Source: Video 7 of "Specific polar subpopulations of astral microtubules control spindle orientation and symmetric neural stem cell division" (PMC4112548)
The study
The authors image living and fixed embryonic mouse brain tissue, compare proliferating with neurogenic progenitors, and alter microtubules or the spindle-cortex linker LGN to study spindle orientation and division.

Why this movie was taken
It belongs to a set comparing proliferating and neurogenic apical progenitors in solvent (DMSO) or 25 pM taxol, a microtubule stabilizer added 2 h before imaging. This one is a neurogenic apical progenitor (Tis21::GFP-positive) with taxol, in an organotypic coronal slice of dorsolateral telencephalon from an E14.5 Tis21::GFP mouse. The signal is DNA, stained with the vital dye Hoechst 33342; the chromosome plate is used as a readout of spindle orientation. The frames are a single greyscale panel and appear to show only DNA. Time step 1.5 min; stated total 12 min, although the file has 8 frames, so the exact span is unsure. No clock or scale bar is visible.

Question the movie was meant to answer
How is the chromosome plate oriented over time during mitosis in a taxol-treated neurogenic apical progenitor?

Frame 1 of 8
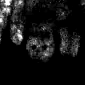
The tissue is the ventricular zone of embryonic neocortex, where elongated apical progenitors span the wall and move their nuclei to the ventricle to divide. The nucleus-free dark space below the lowest nuclei is probably the ventricle, making that edge apical. In mitosis, spindle microtubules align chromosomes in a plate perpendicular to the spindle axis, while astral microtubules connect the poles to cortical force generators recruited through LGN. A plate perpendicular to the ventricle therefore means a spindle parallel to it, and its tilt influences whether both daughters inherit the small apical membrane. Tis21-positive progenitors are the neurogenic ones; taxol, by stabilizing microtubules, tests whether microtubule dynamics help set or hold spindle orientation.

The progenitor at the apical edge has probably finished its apical migration and is in, or about to enter, mitosis: its broad chromatin mass is patchy around two dark holes and shows no edge-on plate. The holes could be nucleoli of a late G2 or prophase nucleus, or gaps between condensed chromosomes in prometaphase or in a plate seen partly face-on; a DMSO-treated neurogenic progenitor in this set shows a holed chromosome ring of that last kind. One frame cannot decide. Beside it, two parallel DNA bands stand perpendicular to the apical edge; they could be separated sister chromatid sets or simply two slender neighbouring nuclei, since they are no brighter than the rounded mass. Spindle, cortex and Tis21::GFP are not visible, so the filmed progenitor's identity remains provisional.

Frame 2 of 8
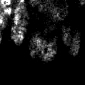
The apical progenitor still has a broad chromatin mass with no edge-on plate, so it is most simply read as a cell in prophase or prometaphase, or one whose plate is tilted toward us. Its outline has become more ragged and indented on the basal side, the long axis of the mass has tilted, and of the two dark holes one is now indistinct and the other smaller. Nucleoli dissolving as the envelope fails would do this, and so would condensed chromosomes shifting on a young spindle and closing the gaps between them; total DNA signal is unchanged. The evidence is modest: neighbouring, apparently interphase nuclei also changed appearance within this 1.5 min step, so part of the difference could come from a slightly different optical plane. There is no spindle orientation to read yet, and no taxol effect can be judged.

The two DNA bands beside it have not separated further. One now looks shorter and lies farther from the ventricle, while the other remains near the apical edge. That weakens the idea of sister chromatid sets in anaphase and favours two slender neighbouring nuclei, though late-mitotic daughters are not excluded.

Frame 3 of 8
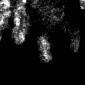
The apical progenitor now shows its chromosomes as a metaphase-like plate, giving the first readable spindle orientation. The broad, ragged chromatin mass has become a narrow bar, brighter along its core, standing about 12° off perpendicular to the ventricle. The unseen spindle should therefore lie nearly parallel to the ventricular surface, at least in this optical plane.

Two processes could give this. Microtubules captured by kinetochores, with motors and chromosome-arm forces, may have drawn the chromosomes to the midzone; or a disc already formed may have turned from a tilted to an edge-on view. The bar is as long as the earlier mass was wide and carries most of its DNA signal, which suits turning, and 1.5 min is short for going from prophase to a plate, so the cell was probably at least in prometaphase in frame 2. The bar shows that this taxol dose has not blocked alignment; its effect on orientation needs later frames and the DMSO comparison.

One neighbouring band has largely faded while the other persists, further favouring separate nuclei.

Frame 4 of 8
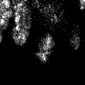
The progenitor's chromosome array appears to have reoriented, with its long axis swinging from about 12° off perpendicular to the ventricle on one side to roughly 15–20° off on the other, a change of about 25–30° in 1.5 min. Nearby nuclei did not rotate with it and barely shifted, so tissue drift does not explain this. If the array marks the spindle midzone, the spindle passed through nearly parallel to the ventricle, probably as dynein at the LGN-marked cortex pulled unequally on astral microtubules, which taxol would not have immobilized.

The array is also slightly broader and looser, with chromatin projecting sideways near its apical end. These projections are probably chromosome arms or chromosomes not yet settled at the midzone, so the plate may still be completing congression, and part of the apparent swing may be chromosomes rearranging or the disc turning partly out of edge-on view. The bright core leans the same way as the whole array, so the projections alone did not create the tilt. There are no two separated chromatid sets, so anaphase has not visibly begun. One swing cannot establish a taxol effect.

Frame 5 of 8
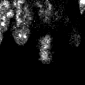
The progenitor's chromosomes have drawn back into a more compact bar, and the arms or stray chromosomes that projected near its apical end are mostly gone, as expected if the last ones are congressing to the spindle midzone. The bar has kept its length and now leans only about 5–7° from perpendicular to the ventricle, still on the side it swung to, so the inferred spindle lies almost parallel to the surface. The large swing has not continued but has partly reversed, by roughly 10–14°. This is probably a correction as pulling on the two spindle poles comes closer to balance, though the settling of the stray chromosomes could account for some of it.

The bar remains broad, with a faint waist, so the plate may be loose or seen partly face-on. No chromatid sets have separated, so anaphase has not visibly begun.

A neighbouring nucleus now shows two compact spots, probably chromocentres of an interphase nucleus. Their sudden appearance suggests a shifted optical plane, which could also account for part of the plate's change.

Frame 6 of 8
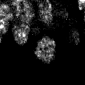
The progenitor's metaphase plate has probably turned partly to face us, so the spindle has swung toward the viewing axis. Within 1.5 min the bar nearly doubled in width but kept almost the same apical-basal length, and its bright core gave way to an even, mottled chromatin disc with small gaps, as expected of chromosomes arranged around spindle microtubules. The disc is still narrower than the bar was long, so an oblique view fits better than an end-on one; for a flat round plate the turn would be roughly 40–50°. The neighbour's paired chromocentres persist, so a focus shift is an unlikely sole cause. Chromosomes scattering from a disturbed spindle, perhaps because of taxol, or chromatids just starting to part, remain possible.

Rotation about the apical-basal axis could keep the spindle parallel to the ventricle, though the plate's tilt can no longer be read reliably. Uneven astral pulling around the lateral cortex could drive it. Such a turn does not require taxol: in the DMSO-treated neurogenic progenitor of this set, an edge-on bar opens within 1.5 min into an almost round chromosome ring. Two separate sister sets are not yet visible.

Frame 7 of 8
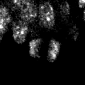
The progenitor has entered anaphase: its single chromosome mass has split into two elongated DNA sets lying side by side along the ventricular surface, with a clear gap between them. Underneath, APC/C activation would have let separase cut cohesin, so that shortening kinetochore fibres and the elongating spindle drew the sisters apart. Chromatin at the ends of one set trails back towards the midzone, as expected of chromosome arms lagging behind centromeres. That set carries about three-quarters of the other's signal in this plane, an imbalance also seen in another normal-looking anaphase of this set and probably due to how the plane cuts the cell.

The line joining the sets lies about 9° from the ventricle, and each set leans by about 10° from perpendicular, so the division axis is nearly parallel to the surface and cleavage would probably run roughly apical-basal. Whether both daughters will inherit the small apical membrane cannot be seen. Taxol at this dose has not prevented anaphase.

The two orderly sets make scattering from a disrupted spindle in frame 6 unlikely. An oblique plate, perhaps with chromatids already starting to part, remains the best reading. The spindle then came back towards the image plane as it segregated, or was never far out of it; the DMSO-treated neurogenic progenitor goes from a face-on ring to two sets side by side in the same 1.5 min, so such a return is feasible.

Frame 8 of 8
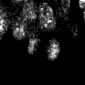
The progenitor is in late anaphase, perhaps entering telophase, with its two chromatid sets still side by side along the ventricle. They moved apart by only about 8% more, after nearly all their separation appeared in the previous interval. In proliferating progenitors of this set, with or without taxol, the corresponding interval added a little over 20%, so either poleward travel here is nearly complete or the sets are partly separating out of the image plane. The line joining them now lies about 15° from the ventricular surface instead of 9°, but one set has lost its apical part and become about a quarter dimmer while the other hardly changed, which alone could tilt the line. Cleavage would still probably run roughly apical-basal. The trailing chromatin near the ventricle in the smaller set may have been drawn in, but neighbouring nuclei also fade or brighten, so a focus shift or an axis tilting in depth is likelier than unequal segregation.

Across the movie, the plate swung while staying within about 20° of perpendicular to the ventricle whenever its tilt was readable, and it ended in a division close to ventricle-parallel. Taxol therefore blocked neither reorientation nor segregation in this cell. Cytokinesis and apical-membrane inheritance remain unseen.

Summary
Apical progenitors divide at the ventricle, where astral microtubules and LGN-linked cortical motors position the spindle and so the cleavage plane. The progenitor began with a broad, holed chromatin mass (0–1.5 min), either prophase/prometaphase or a plate seen partly face-on. By 3 min its chromosomes formed a bar about 12° off perpendicular to the ventricle. At 4.5 min the bar was slightly looser and leaned roughly 15–20° the other way; by 6 min it was more compact and had come back to about 5–7° from perpendicular. At 7.5 min the mass broadened again, probably because the plate turned obliquely towards the viewing axis, although early chromatid parting could contribute. By 9 min two sister sets had separated along the ventricular surface, as expected once separase cuts cohesin. At 10.5 min they were about 8% farther apart, and the line joining them had tilted from about 9° to about 15°, mostly because one set lost its apical part from view. Taxol therefore did not prevent alignment, reorientation or anaphase in this cell. Spindle, cortex and cytokinesis were not visible.

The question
The movie answers this partly. In frames 3–5 the plate stayed within about 20° of perpendicular to the ventricle but was not fixed: it swung about 25–30° between frames 3 and 4, then returned by roughly 10–14°. Its orientation is unreadable in frames 1–2 and uncertain in frame 6, where it probably turned out of edge-on view. Frames 7–8 show a division axis about 9–15° from the ventricular surface, predicting roughly apical-basal cleavage. With ragged outlines, a single plane and only three readable plate angles, rotation cannot be fully separated from chromosome rearrangement. Compared with the one DMSO-treated neurogenic progenitor in this set, whose plate moved about 8–14° per 1.5 min before also turning face-on just before anaphase, this cell gives no sign that taxol froze the plate. The edge-on plates of the two proliferating progenitors, one in DMSO and one in taxol, moved by about 10° or less per step. With one cell per condition, an effect of taxol on the size of the movements cannot be judged.

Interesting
1. The plate broadened from a bar to a holed disc 1.5 min before visible anaphase (frames 5–7). The DMSO-treated neurogenic progenitor does the same, opening from a bar to a ring one frame before its sister sets appear; the two proliferating cells do not. The spindle may rotate about the apical-basal axis until shortly before segregation, perhaps more in neurogenic progenitors, a movement that plate tilt alone would miss. Confidence is moderate that the turn occurs and low that it is cell-type specific; fast three-dimensional imaging of spindle poles and chromosomes in many cells would test it.

2. The apical end of a slender neighbouring nucleus lay progressively farther from the ventricle from frame 1 to frame 8 while its signal fell by more than 80%. Over frames 5–8 a nucleus just basal to the dividing cell grew brighter and its apical end came nearer the ventricle. These could be basal and apical nuclear migrations continuing in taxol, but a slowly drifting optical plane cutting slanted nuclei would produce both. Confidence in real migration is low. Nuclear tracking in volume with a cell-cycle reporter, with and without taxol, would tell.

3. One sister set was dimmer from its first appearance and became smaller and slightly more basal in frame 8. Unequal-looking sets also occur in a proliferating taxol-treated cell of this set, so sampling by one plane is the likeliest cause; a slightly oblique axis could still place the daughters unequally relative to the apical membrane. Confidence in a real size difference is low. Volumetric DNA measurement, with cadherin-hole and membrane labelling through cytokinesis, would test both.

